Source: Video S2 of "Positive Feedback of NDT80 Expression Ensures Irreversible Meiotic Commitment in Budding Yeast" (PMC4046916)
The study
The authors induce diploid budding yeast (W303 background) to enter meiosis in sporulation medium, hold them in microfluidic chambers, then flow in synthetic complete medium, which contains glucose and amino acids. They follow single cells by time-lapse microscopy to see how the response depends on the meiotic stage at the switch and on the transcription factor Ndt80.

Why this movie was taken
It is an example of a cell with normal NDT80 that received complete medium in prometaphase I, a stage judged from spindle length. Spc42-mCherry (red) marks spindle pole bodies. Two proteins are green and are told apart by shape: Zip1-GFP, part of the synaptonemal complex, and GFP-Tub1, which marks microtubules. Fluorescence is overlaid on a transmitted-light (DIC) image. Single panel; images every 10 min for 440 min, shown at 400 ms per image, so each image repeats over several video frames. The frame at which the medium changed is not stated, and no clock or scale bar is visible in the two frames checked.

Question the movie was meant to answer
What does a cell do after complete medium is supplied at this stage?

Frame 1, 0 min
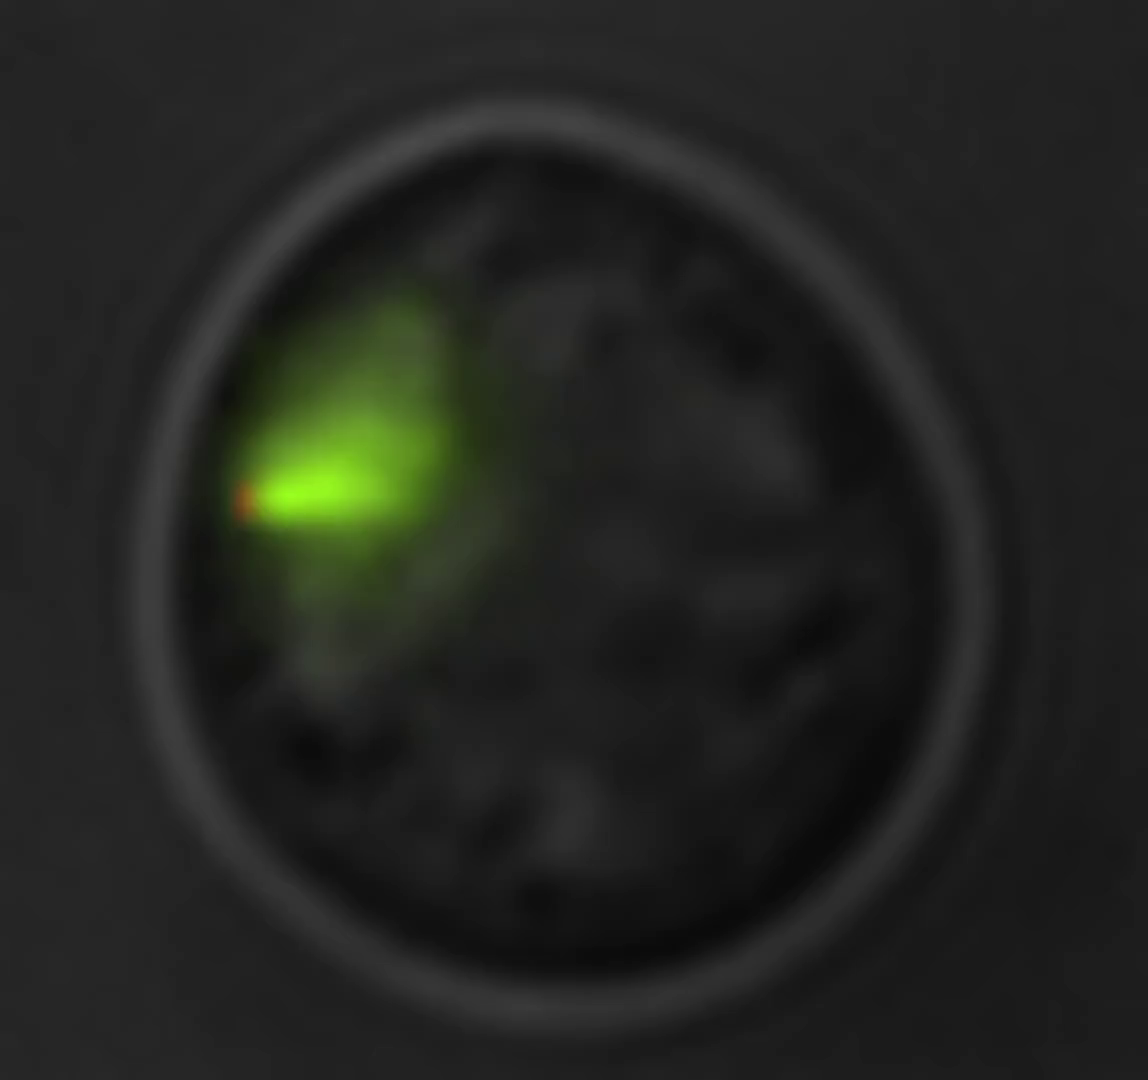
This diploid yeast cell is in meiosis, the two-division program that makes four haploid spores under starvation. In prophase I its homologous chromosomes pair and recombine, held together by the synaptonemal complex, which contains Zip1. Ndt80 then switches on the genes for pachytene exit: Zip1 comes off the chromosomes, and the duplicated spindle pole bodies, embedded in the nuclear envelope, separate and build a spindle inside the intact nucleus. In earlier work, yeast given nutrients before commitment could abandon meiosis and bud again, while committed cells finished both divisions. The experiment asks which path a cell with normal NDT80 takes when complete medium arrives in prometaphase I.

At this point the cell is probably still in late prophase I, before the spindle forms. Only one Spc42 focus is visible, near the cell edge, as expected if the duplicated pole bodies still lie side by side. A dense GFP-Tub1 bundle runs from it toward the cell interior, and the fainter, broader signal around it is probably Zip1-GFP in the nucleus, too blurred to show whether it is still on chromosomes. A short spindle with its second pole dim or out of focus remains possible. The cell has no bud, and the medium has probably not yet changed.

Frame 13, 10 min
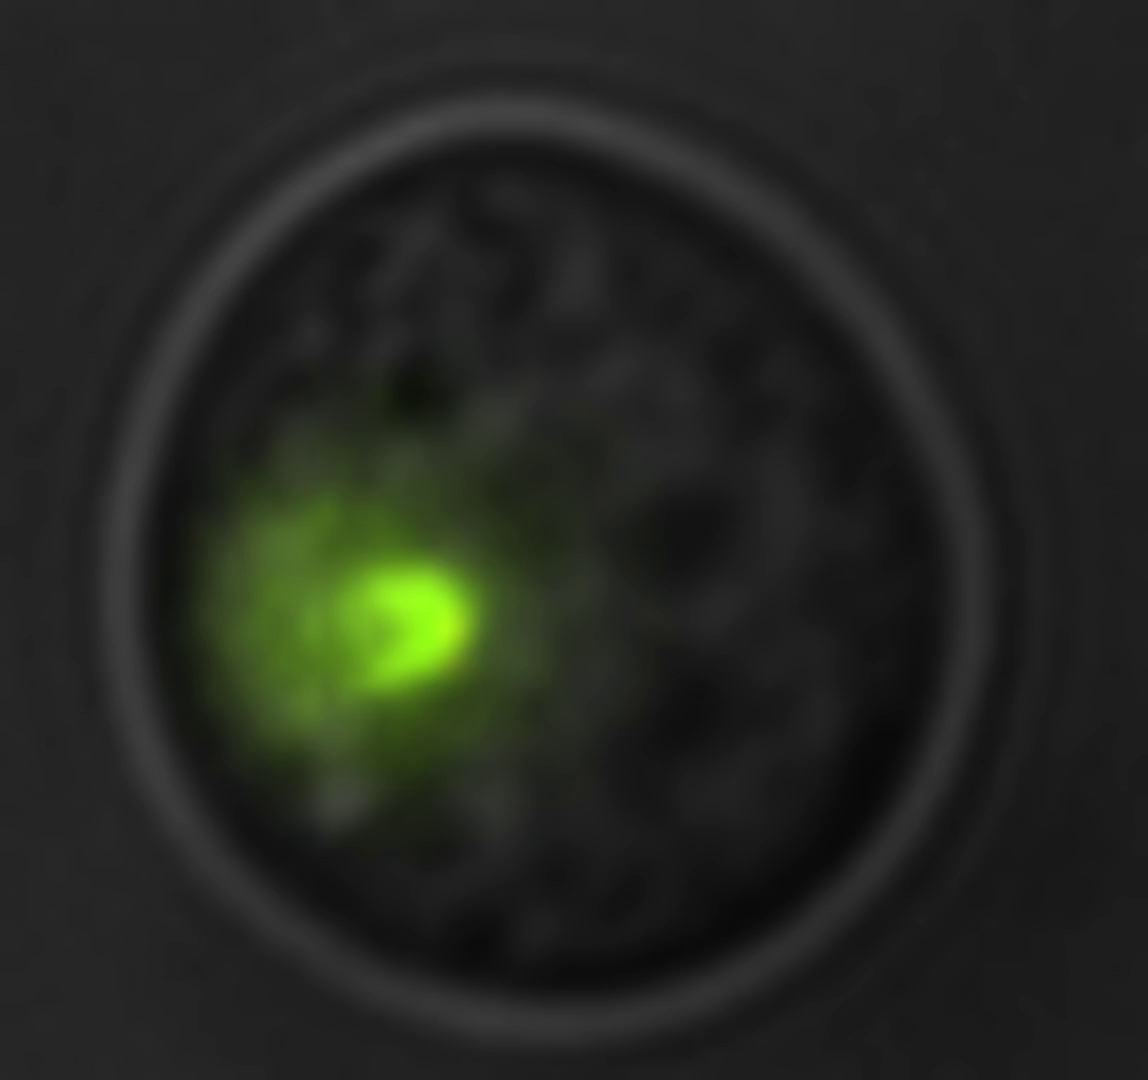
The cell still shows no bipolar spindle, so late prophase I remains the likeliest reading, but the contents of its nucleus have been rearranged. The compact GFP-Tub1 bundle first tilted by about 30° while still anchored to a single Spc42 focus beside the cell edge. It has since given way to a bright horseshoe on the side of the nucleus facing the cell interior, opening back toward that edge. A weak Spc42 trace lies on the closed, interior-facing side of the horseshoe. The nucleus has therefore probably turned, carrying the pole body with it, and the arms are microtubules fanning back into the nucleus. In other studies, prophase I telomeres linked through the nuclear envelope to cytoplasmic actin move chromosomes and distort the nucleus within seconds (PMC8656277), which could explain this.

The Spc42 trace is too dim, and too masked by the bright GFP, to judge pole body separation. A curved Zip1-GFP mass is less likely but not excluded. The fainter, presumably Zip1-GFP signal persists, and no bud has formed.

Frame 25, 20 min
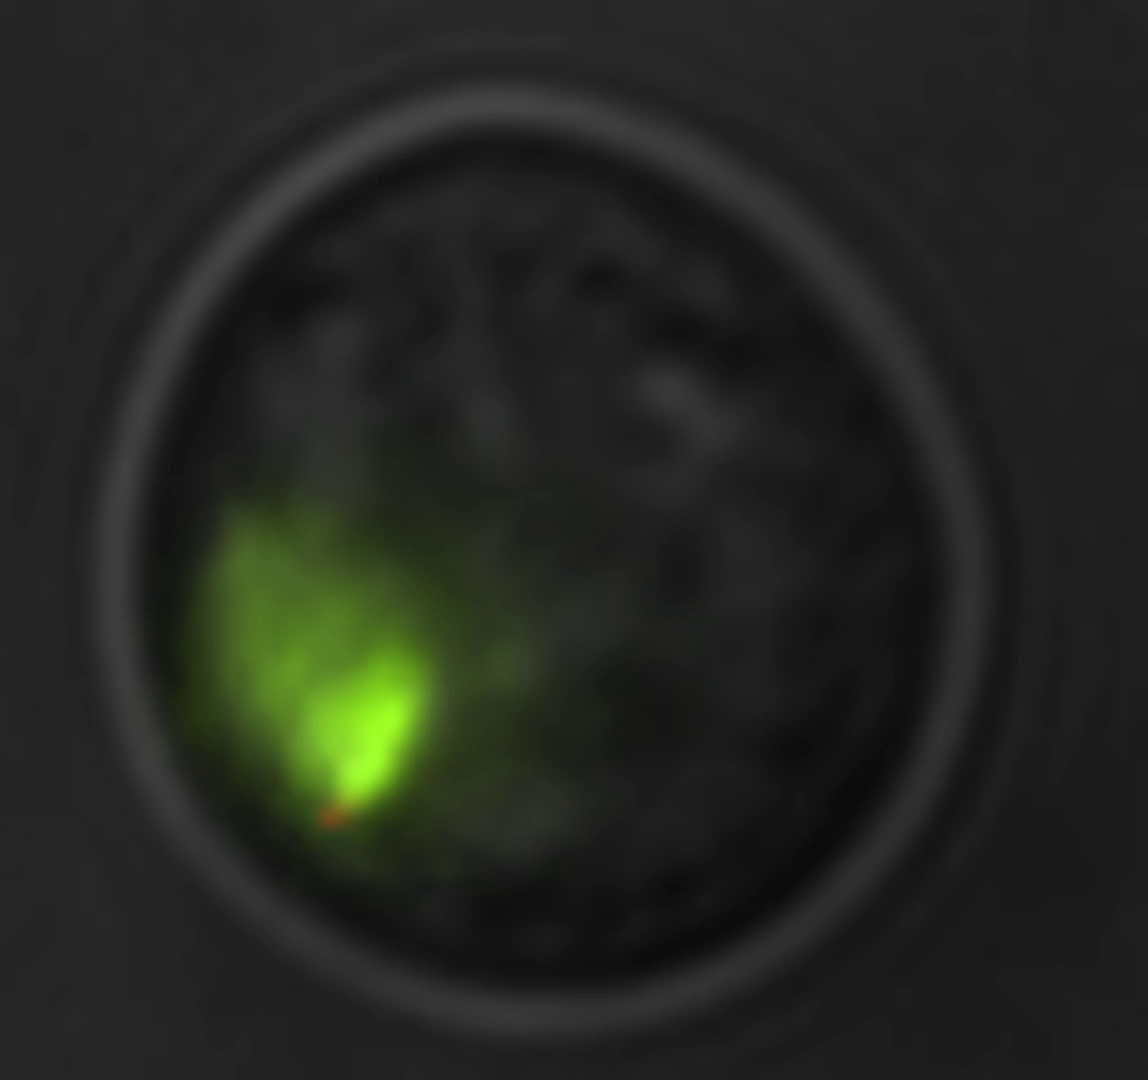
The cell still appears to be in late prophase I, with its duplicated pole bodies unseparated and a one-sided microtubule array. A single Spc42 focus has reappeared near the cell cortex, at the narrow end of a bright wedge that widens into the nucleus. That shape fits GFP-Tub1 microtubules fanning from one site, and weakens the idea that the earlier horseshoe was a curved Zip1 mass. A bipolar spindle would need a second Spc42 focus at the far end, and none is visible, though one could be out of focus.

The array has changed position and orientation again, so the nucleus is probably still turning or being pulled. The fainter, probably Zip1-GFP signal now tapers toward the pole, suggesting a nucleus drawn out on that side. Telomere-led, actin-driven movement could do this, as could cytoplasmic microtubules pulling on the pole body; 10-min sampling cannot separate them.

Zip1 shows no clear loss, so pachytene exit is not evident, and no bud has formed.

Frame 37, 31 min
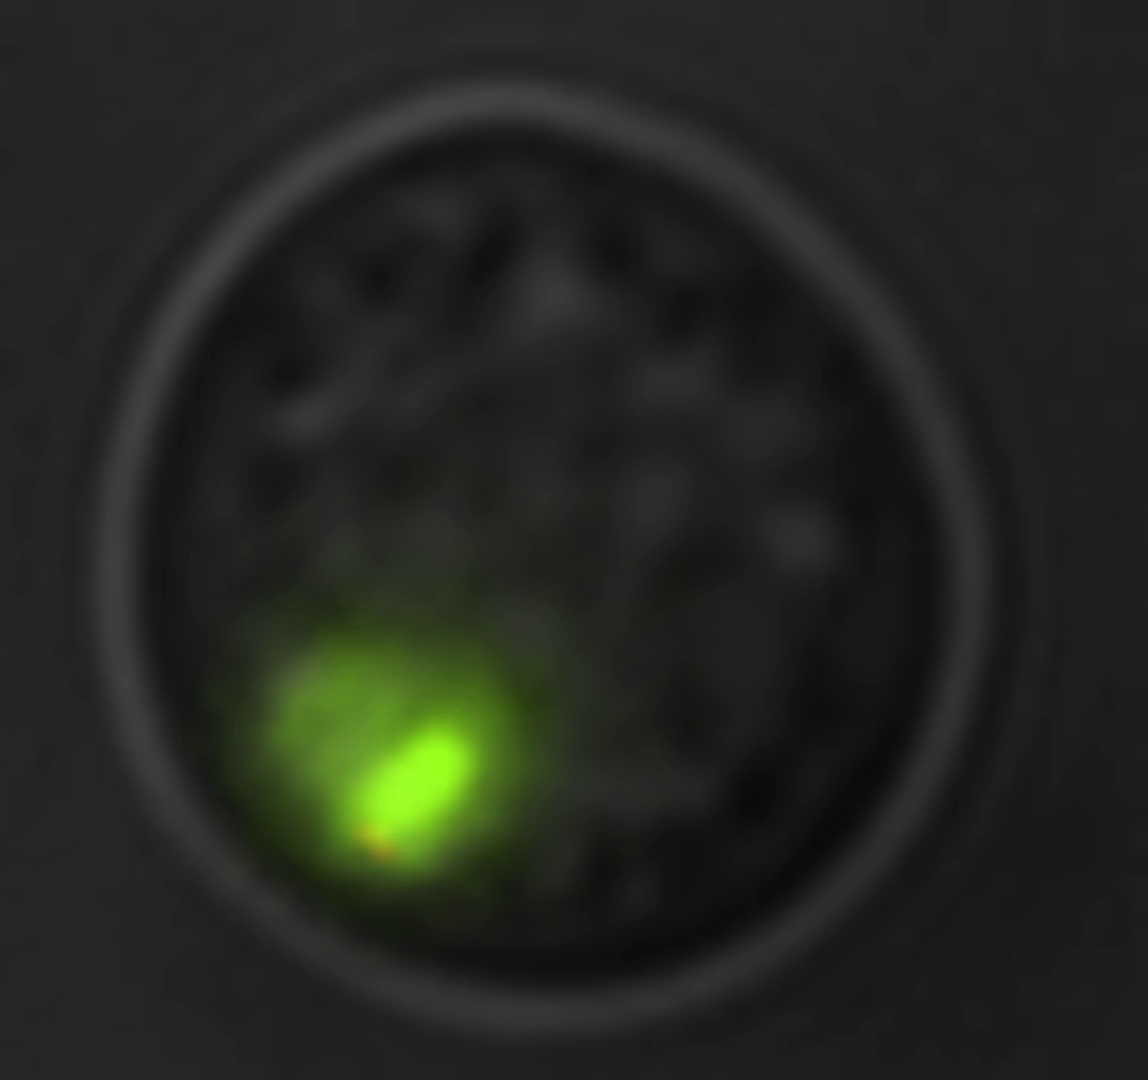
The cell still looks to be in late prophase I, with no sign of a bipolar spindle, but its one-sided microtubule array has closed from a wedge into a short, thick bar. The bar still begins at the Spc42 signal beside the cortex and ends inside the nucleus with no visible second pole. Its microtubules have probably bundled, or the fan has turned so that it is seen edge-on. A compact Zip1 aggregate lying beside the pole body could contribute to it.

Spc42 is now a short streak running across the end of the bar. That would fit duplicated pole bodies lying side by side before separation, though motion or blur could also smear one focus.

The fainter, probably Zip1-GFP signal has shifted along the cortex with the pole body and become rounder, so the nucleus seems to have relaxed from its drawn-out shape while still moving. Zip1 persists, and no bud has formed.

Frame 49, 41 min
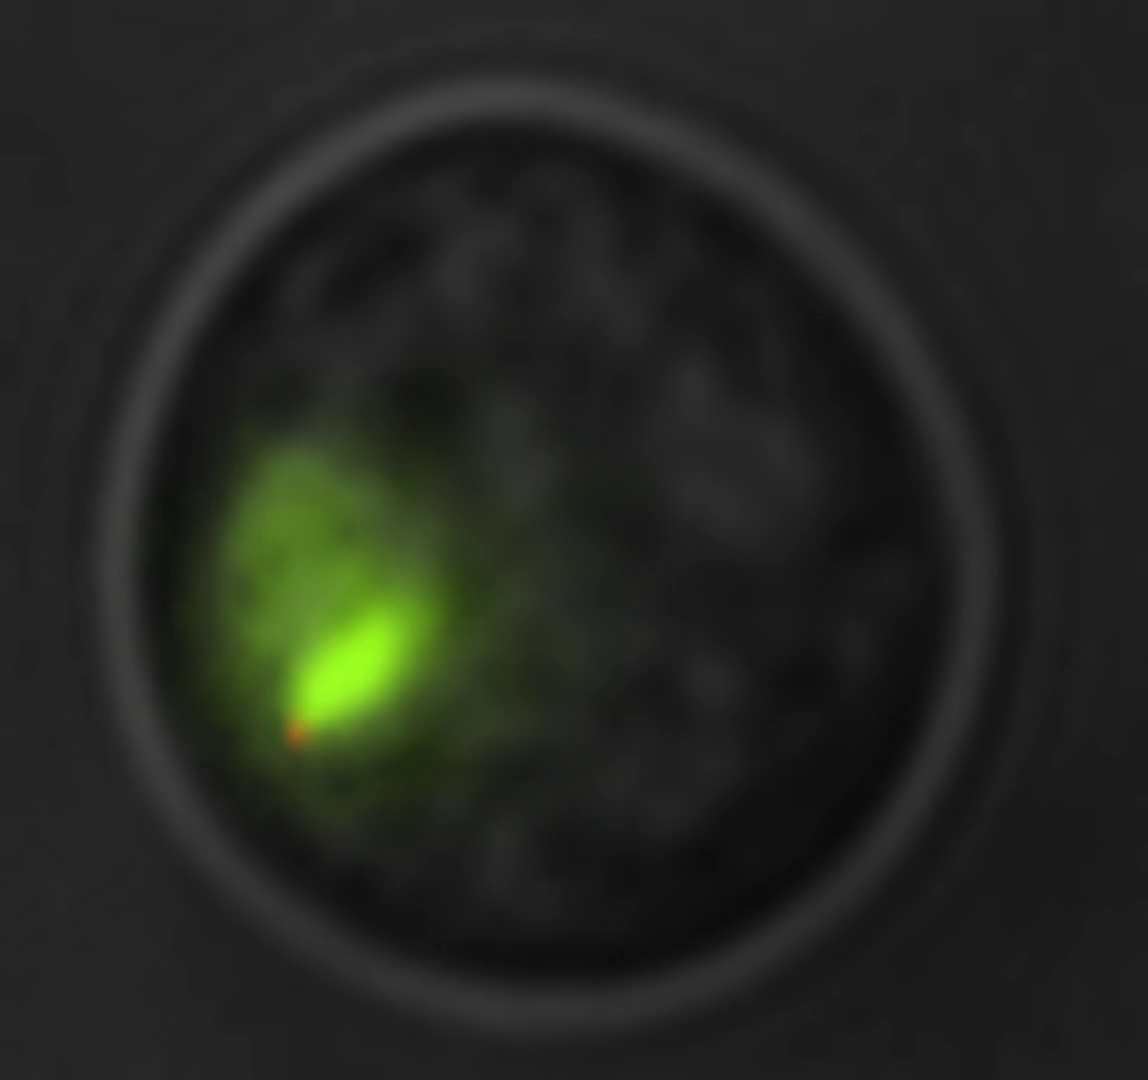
The cell still appears to be in late prophase I, with one visible pole. Its nucleus is still being carried along the cortex, and the pole body and bright bar have travelled together while keeping nearly the same angle. Because the bar has kept its length through this move, it is more likely a stable GFP-Tub1 bundle than a fan briefly seen edge-on. A short spindle whose second pole is hidden by the bright GFP remains possible, as does some contribution from aggregated Zip1.

Spc42 has gone from a streak to a compact focus at the bar's narrow outer end, so the streak did not mark the start of lasting pole separation.

The fainter, probably Zip1-GFP signal has drawn out along the cortex, mostly to one side of the bar, suggesting that the nucleus or its chromatin is again being stretched. Actin-driven telomere movement could do this. Zip1 persists, so pachytene exit is still not evident, and no bud has formed.

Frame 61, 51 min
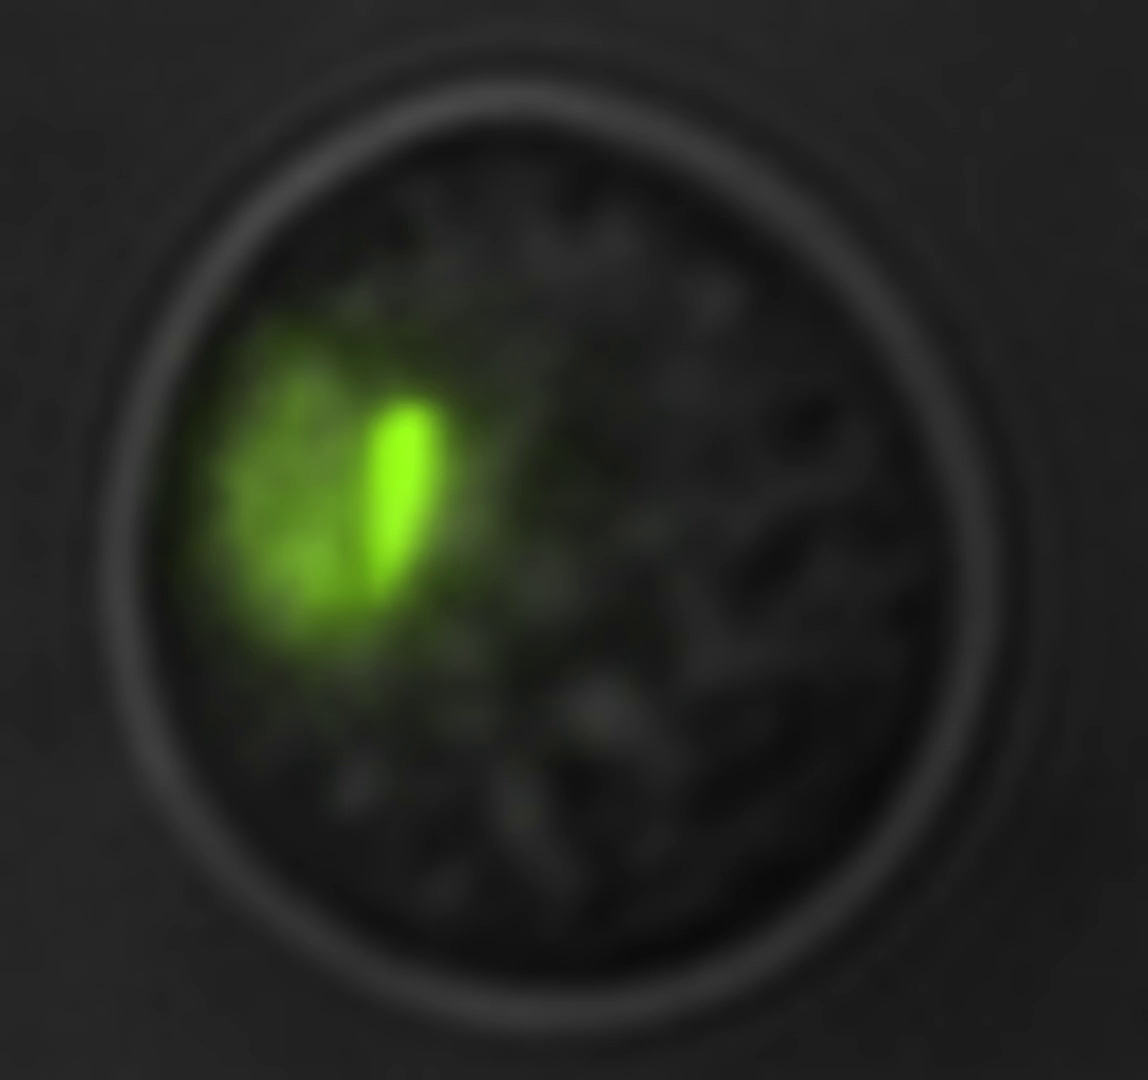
The cell still gives no clear sign of leaving prophase I, but its bright bar has swung away from the cortex and turned by roughly 40°. The bar now lies along the side of the nucleus that faces the cell interior, with nearly all the fainter, probably Zip1-GFP signal between it and the cortex. A turning nucleus carrying the bar with it would explain this, although the bar may also have moved relative to the chromatin.

The bar is slightly narrower and about as long as before, so there is no convincing spindle elongation. If it is the same GFP-Tub1 bundle, its tapered end is probably the pole end, but Spc42 is not visible at either end, so it could also be a short spindle with both poles dim or out of focus. Without a visible pole to anchor it, a Zip1 aggregate (polycomplex) becomes a more serious alternative than earlier notes allowed.

The broad nuclear signal remains, so Zip1 loss is not evident, and the cell has no bud.

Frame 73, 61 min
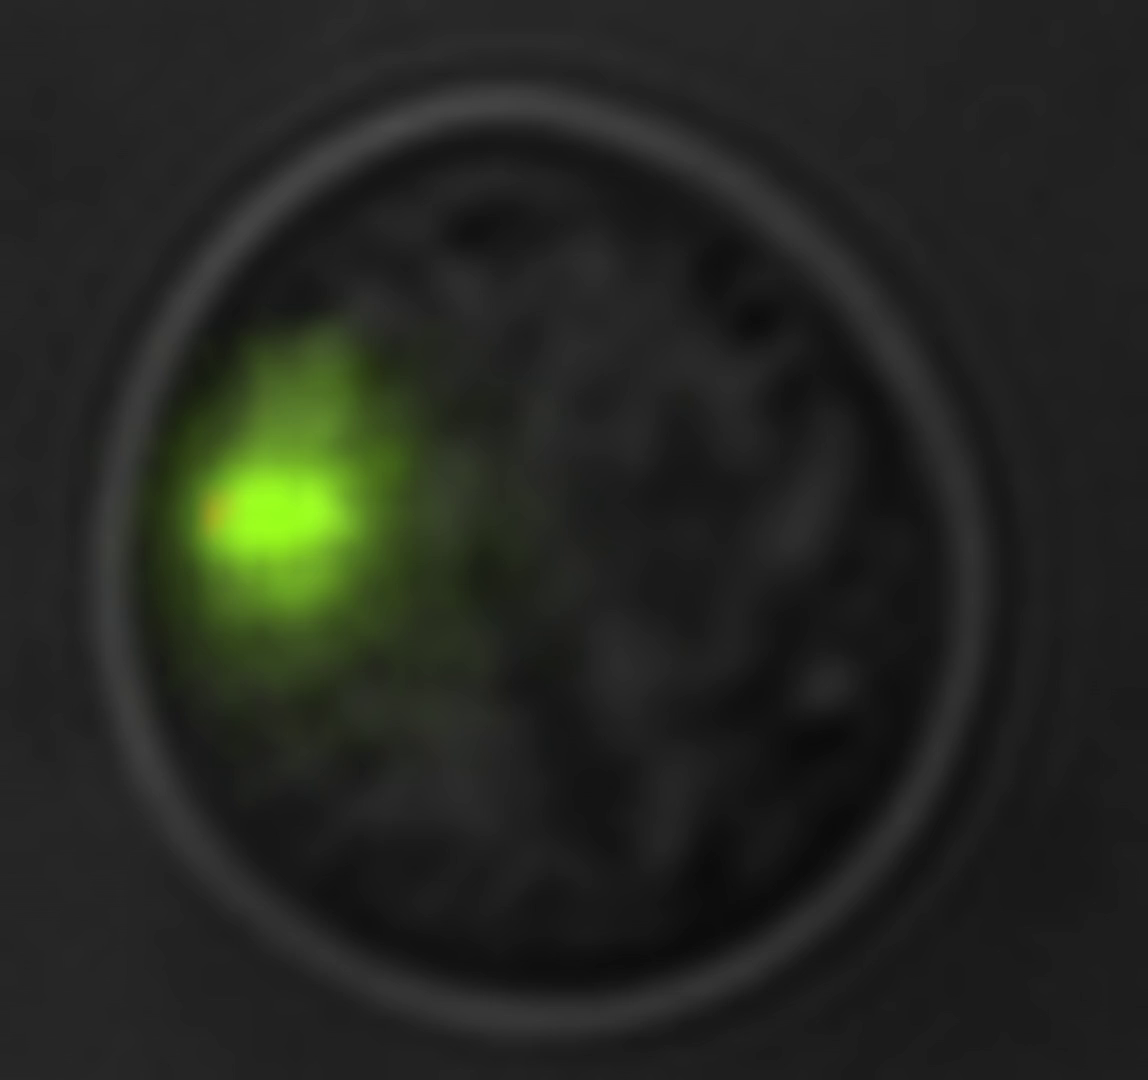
The cell still looks to be in prophase I, and its microtubule array is once more attached to a pole body beside the cortex. The bar has swung back by about 80° to point from the cortex into the cell, with a single Spc42 focus at its cortical end. The nucleus has probably turned again, carrying pole body and bar together. Spc42 at the bar's end, as in several earlier frames, favours a GFP-Tub1 bundle growing from unseparated pole bodies and weakens the free Zip1 aggregate raised at 51 min, without excluding an aggregate that happens to lie there.

The bar is slightly shorter, thicker and softer-edged, probably because it is tilted or partly out of focus, so the spindle shows no elongation; a hidden second pole remains possible.

The fainter, probably Zip1-GFP signal now flanks the bar on both sides and is narrower, which fits a turned or reshaped nucleus. It persists, so Zip1 loss is not clear, and no bud has formed.

